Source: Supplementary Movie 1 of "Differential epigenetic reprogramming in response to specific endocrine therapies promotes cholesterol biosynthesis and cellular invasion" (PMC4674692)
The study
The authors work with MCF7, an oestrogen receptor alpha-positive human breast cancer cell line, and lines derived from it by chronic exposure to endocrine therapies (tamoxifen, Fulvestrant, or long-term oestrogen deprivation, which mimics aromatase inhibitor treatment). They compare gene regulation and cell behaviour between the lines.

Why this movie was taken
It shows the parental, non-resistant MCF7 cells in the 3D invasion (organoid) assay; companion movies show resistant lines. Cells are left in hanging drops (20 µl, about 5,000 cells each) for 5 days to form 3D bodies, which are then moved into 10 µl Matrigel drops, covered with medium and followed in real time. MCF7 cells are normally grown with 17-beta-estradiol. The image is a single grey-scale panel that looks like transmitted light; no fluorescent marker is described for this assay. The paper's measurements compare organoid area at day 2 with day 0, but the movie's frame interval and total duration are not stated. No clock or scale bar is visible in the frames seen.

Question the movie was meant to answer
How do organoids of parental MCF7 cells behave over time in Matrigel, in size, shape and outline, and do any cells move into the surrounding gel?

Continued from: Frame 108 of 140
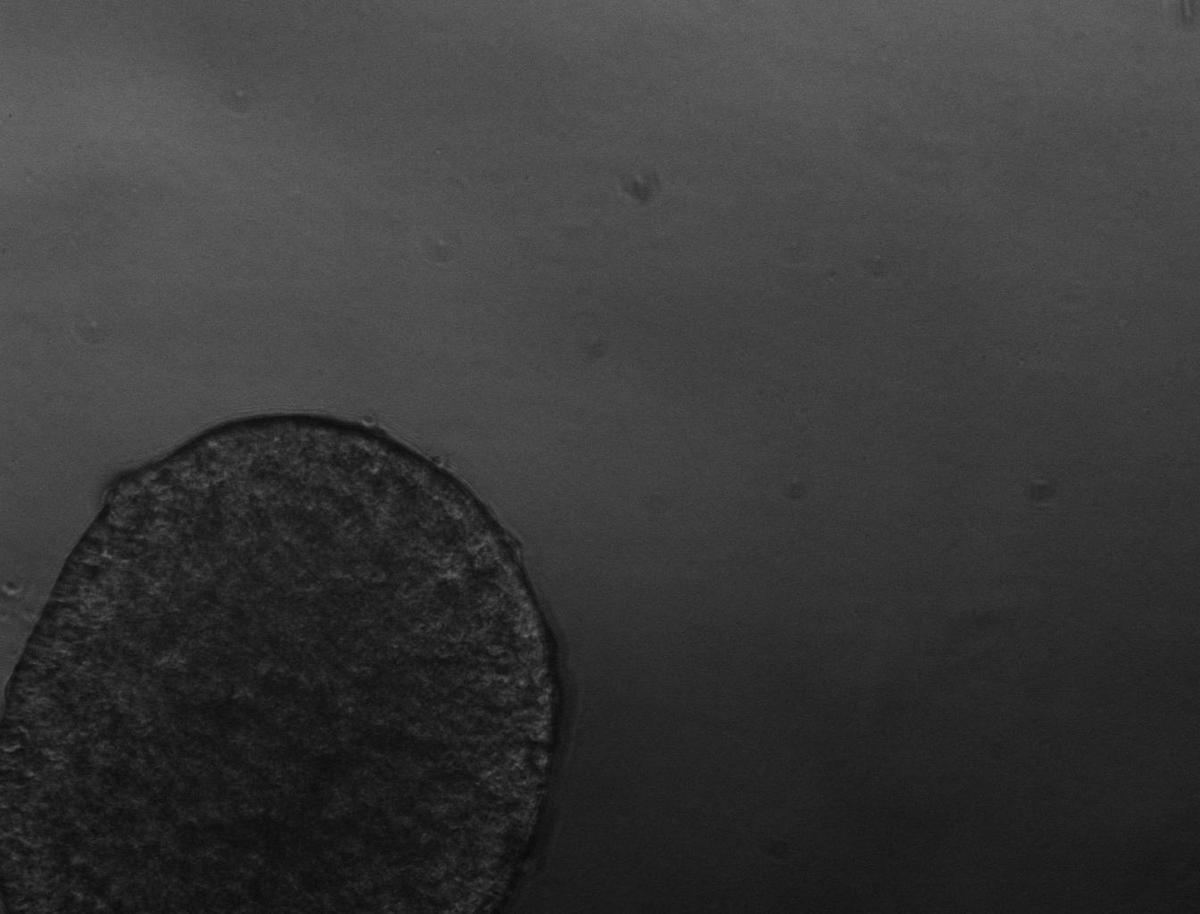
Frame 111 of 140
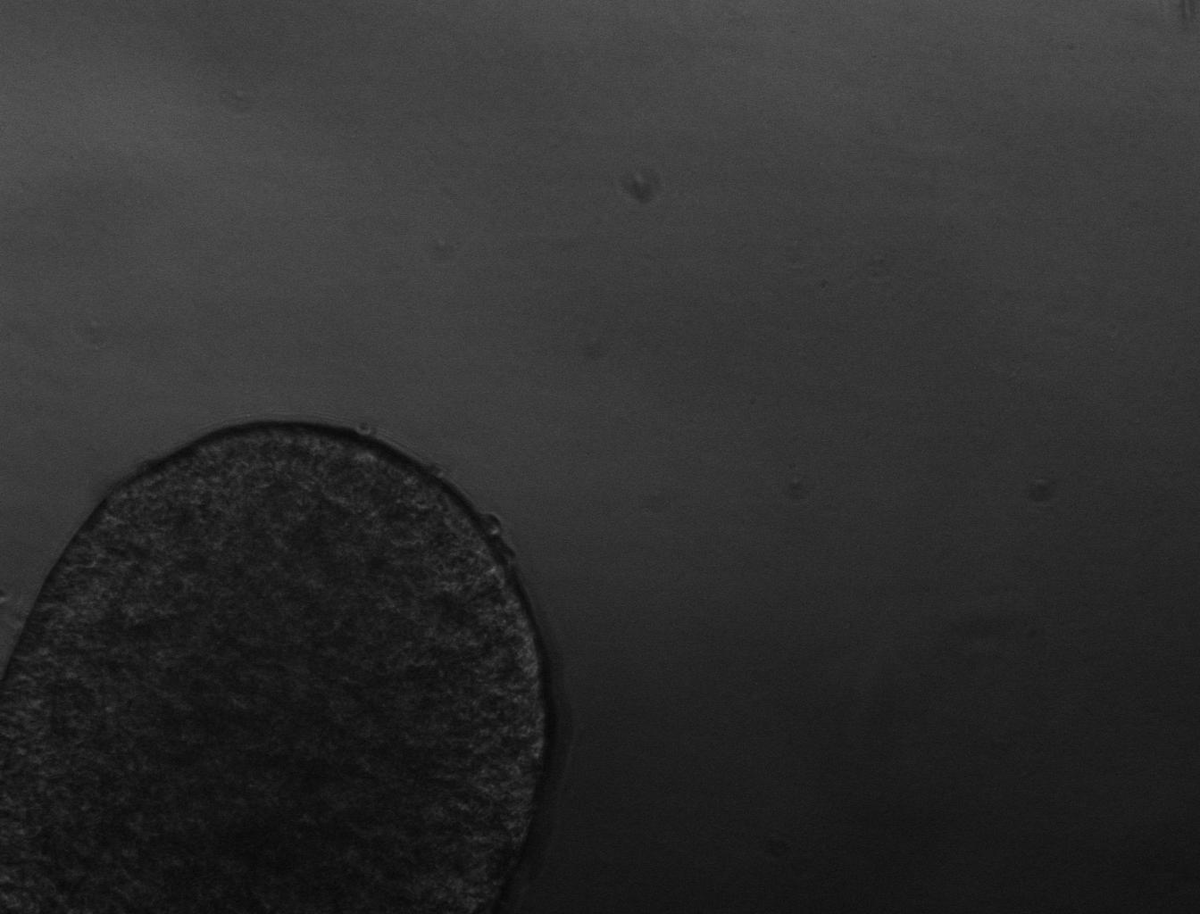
The MCF7 tissue stays cohesive and its outline smooths at the site of the recent bulge: by frame 110 the low swelling left on the shoulder above the filling flank has flattened into a nearly continuous curve. Surface cells there may have closed ranks under adhesion and cortical tension, as expected after a rounded cell is lost, or a remaining body may simply lie out of focus; these frames cannot decide.

On the opposite shoulder, a small dome at frame 109 becomes a distinct round, refractile body by 110, just above an existing low bump, and persists at 111. It may be a cell being extruded or blebbing, or a loosely attached cell coming into focus. It stays against the surface and sends no strand into the gel.

The flanks, the crown and the surface bodies shift together with fine specks far out in the gel, so this step is mostly drift of the whole sample. What is left over, a few percent of the tissue's width at most, fits slow continued broadening but is too small to show growth on its own.

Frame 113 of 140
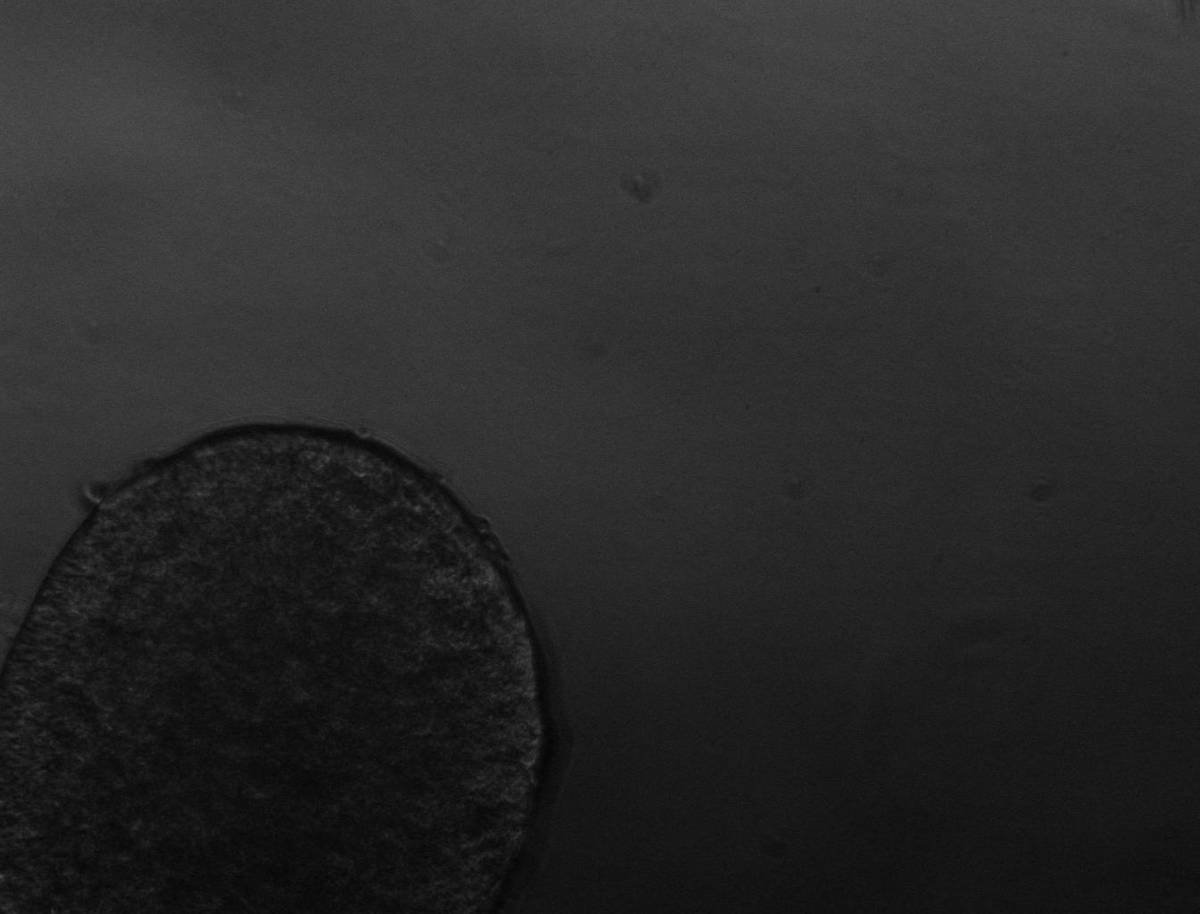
The MCF7 tissue stays one cohesive oval, but its surface is bulging again on the shoulder above the filling flank, close to where the earlier knob relaxed. The curve there is still nearly smooth at frame 112. By 113 a rounded, refractile body with a bright outer crescent sits on it, and a low dark bump beside it toward the crown is more distinct. This could be a second cell being extruded or blebbing, or the earlier body coming back into focus, so the smooth contour seen just before need not mean that the surface had healed.

On the opposite shoulder, the round body flattens into a low bump over the same frames. Its cell may be retracting or detaching, but texture and specks also change contrast, so a small focal change could explain both events. Neither body sends a strand into the gel. The crown and the opposite flank shift no more than sample drift and measurement error allow, giving no evidence of growth or invasion.

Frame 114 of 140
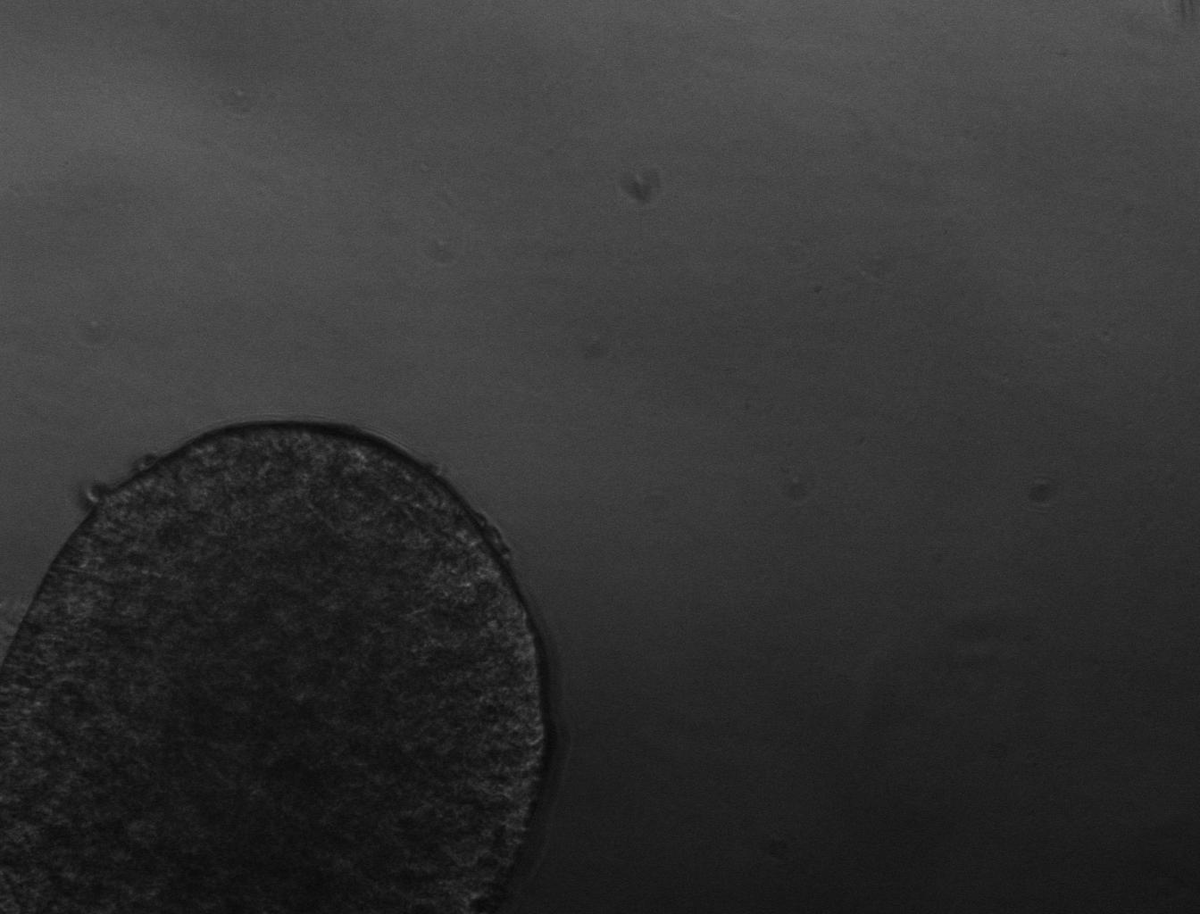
The MCF7 tissue remains a single cohesive oval, and its cells still show no strands or departures into the gel. On the shoulder above the advancing flank, the refractile body persists at the same attachment point, and the low dark bump beside it, toward the crown, now resolves as a second small rounded body. These could be neighbouring cells being extruded, blebbing or dying, or loosely attached cells. Their blunt form, held against the surface, does not suggest invasion.

A small body on the crown's far side disappears in the same step, and the bumps on the opposite shoulder look flatter. Specks throughout the gel sharpen at the same time, so a focal change probably explains much of this appearing and disappearing, and I cannot count it as cell turnover. The crown rises by a tiny amount and the opposite flank barely moves, too little to show growth.

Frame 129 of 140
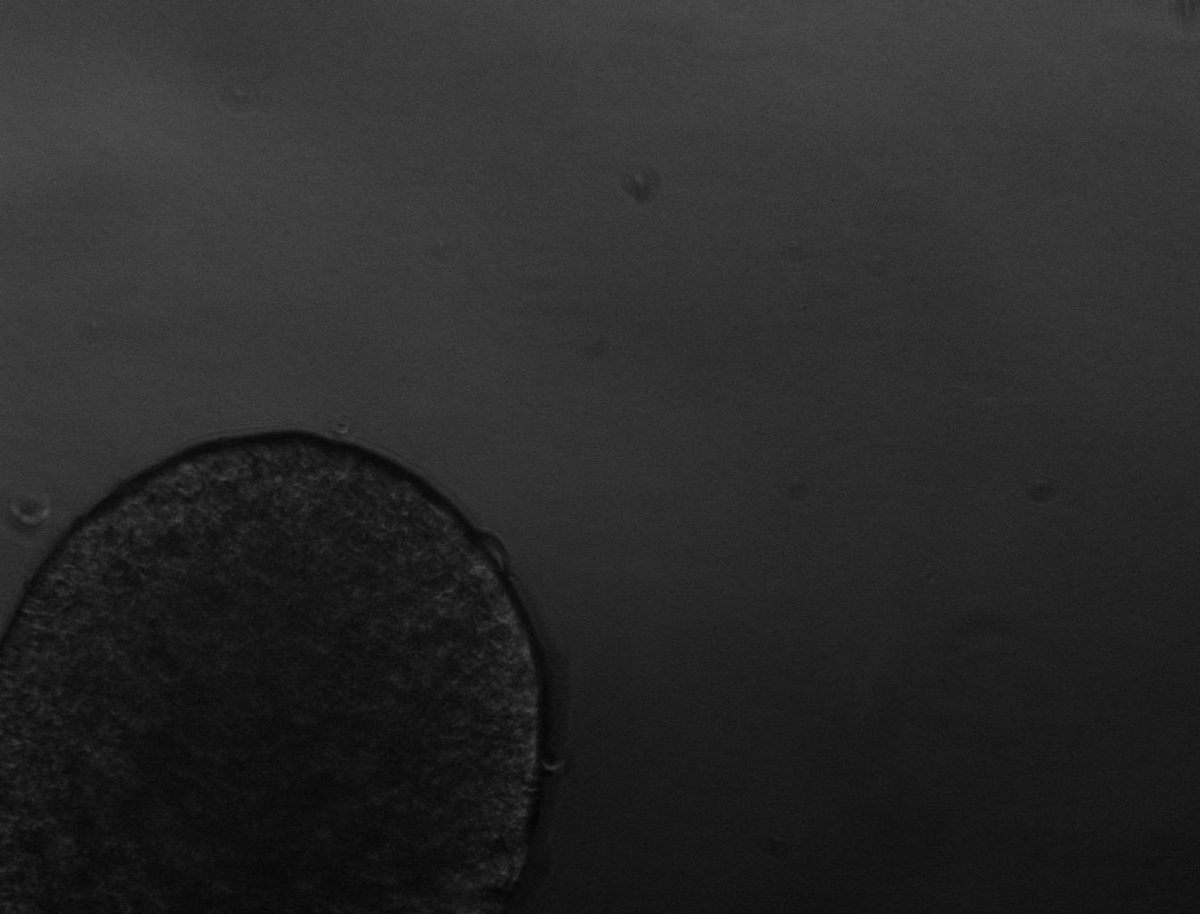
The MCF7 tissue keeps rounding and widening as one cohesive oval, but it now gives the clearest candidate yet for a cell leaving its surface. On the shoulder above the filling flank, the refractile body is lost from view by frame 119. A larger round one sits at the same place from 122, stays in contact until 124, then moves outward by a little more than its own diameter relative to the gel, leaving a clear gap by 129. Whether it is the earlier body is uncertain. Sample drift accounts for only a small part of this travel, and the shoulder's advance for roughly a quarter at most. A loosened, extruded or dying cell, or debris, fits its shape best. Rounded-cell migration remains possible, but no strand follows it, so invasion is unproven.

A small body on the crown also comes to sit just clear of the surface between about 120 and 124, although the thickening rim may exaggerate the gap. On the opposite flank, a bulge present by 116-118 becomes a small round body that protrudes from the surface by 122-124 and stays there. The shoulder above it develops a smooth dome, clearest from 126, probably a bleb or bulging cells; focus may contribute. Relative to the drifting gel, both sides and the crown move outward, so the tissue is still enlarging in projection, by growth or flattening.

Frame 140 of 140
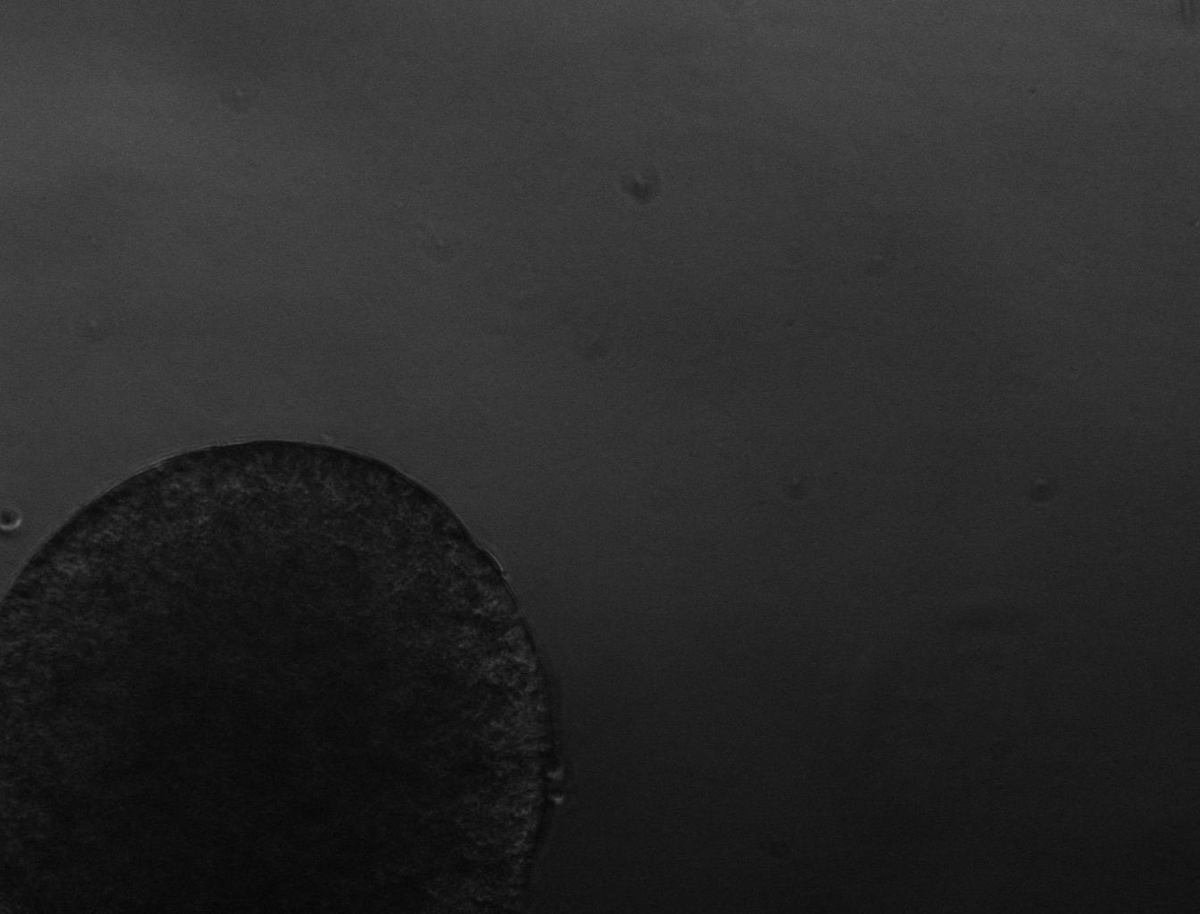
The MCF7 tissue ends the movie as one cohesive, rounded body, its surface cells still held together. The detached round body beside the filling flank now moves little more than the sample drifts, so its real outward travel ended at about frame 129. That fits a cell or body that came loose and then lodged in the gel better than one migrating steadily, and it still has no visible protrusions. The crown sinks a little less than the sample drifts, so the tissue is not shortening there.

On the opposite shoulder, the dome persists as a blunt knob through 139, where the rim has already thinned, and looks like a low step at 140. Two bodies appear below it at 140 where one was seen before. The main focal change comes one frame earlier, so part of this may be real retraction and bulging, but one frame cannot establish either.

Across the movie, adhesion and cortical tension probably drove the lobes to fuse and round. Relative to the gel, the crown first drew back as the bodies compacted, up to about frame 50, and then the crown and both flanks moved outward, so the tissue enlarged in projection as well as rounding. I see no strands or proven invasion, and cropping hides the final size.

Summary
MCF7 cells behave as a cohesive epithelial tissue here. E-cadherin adhesion, strong at the membranes of MCF-7 spheroids in other work (PMC13116449), and cortical actomyosin probably act like surface tension, while rearrangement lets touching lobes merge. The tissue starts as a lobed chain (frame 1). By about frame 33 the lower lobes have merged and the side lobe is nearly incorporated, leaving two bodies. Their seam is dark until about 35, then fades steadily to near the texture of the tissue by 51, while the neck grows from about 250 to over 350 pixels wide (frames 29–47). The tissue becomes an oval by 72 and has a broad, nearly circular visible outline by 140.

The whole sample drifts through the movie, shown by fine specks far out in the gel, and the tissue becomes cropped. Against those specks, the crown draws back until about frame 50, then the crown and both flanks move outward to the end. The early phase is therefore fusion and compaction with little change in area, and the later phase is enlargement in projection. Proliferation probably contributes, since MCF-7 spheroids are rich in Ki-67 (PMC13116449), although flattening, swelling or tilt could too. Small rounded bodies come and go at the surface, partly through focus, and one separates between frames 124 and 129.

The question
The movie answers partly. For shape and outline it is clear: the parental organoid fuses and rounds, losing its clefts and keeping a smooth, coherent border (frames 1, 41, 72, 108, 140). For size, projected area is nearly constant to about frame 33, and the visible part alone then exceeds the starting area by roughly a tenth at 72 and nearly a fifth at 96–108; the true increase is larger because part of the tissue is out of view. Without a known interval I cannot match it to the paper's day 2 measurement. For invasion, I see no strands or elongated cells entering the gel. Such behaviour is visible in the same assay in companion movies: tamoxifen-resistant cells extend elongated processes, and oestrogen-deprived cells break the smooth edge and spread widely. A detached round body (frames 124–140) could be a cell that left, but it moved only about its own diameter and then stayed with the gel, so shedding, death or debris fit at least as well. One organoid cannot represent the line.

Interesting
First, lobes fuse at different rates: the central seam outlasts the others (frames 33–51), although its contact widens before it fades. Contact geometry, or matrix trapped between the bodies, may delay cell mixing. I am fairly sure of the lag and unsure of its cause. Mixing differently labelled aggregates, staining laminin and E-cadherin, and inhibiting myosin would test this.

Second, the interior darkens relative to the margin as the tissue widens, from about frame 72 to 140. The tissue may simply be thicker, which would fit growth, or its core may be hypoxic or dying. Confidence in a biological core is low because illumination is uneven and focus varies. Optical sections with a hypoxia probe, cleaved caspase-3 and Ki67 would separate thickness, death and proliferation.

Third, small bodies beside the tissue move away from it faster than the sample drifts, on both sides, so the enlarging tissue probably pushes the gel aside; I am fairly confident of the movement. The rounded bodies that recur at the surface (frames 93–140) may be extruded or dying cells, blebs, or rounded migrating cells, and their identity is unknown. Nuclear and membrane reporters, a death dye, and beads in the gel would distinguish shedding, migration and gel displacement.

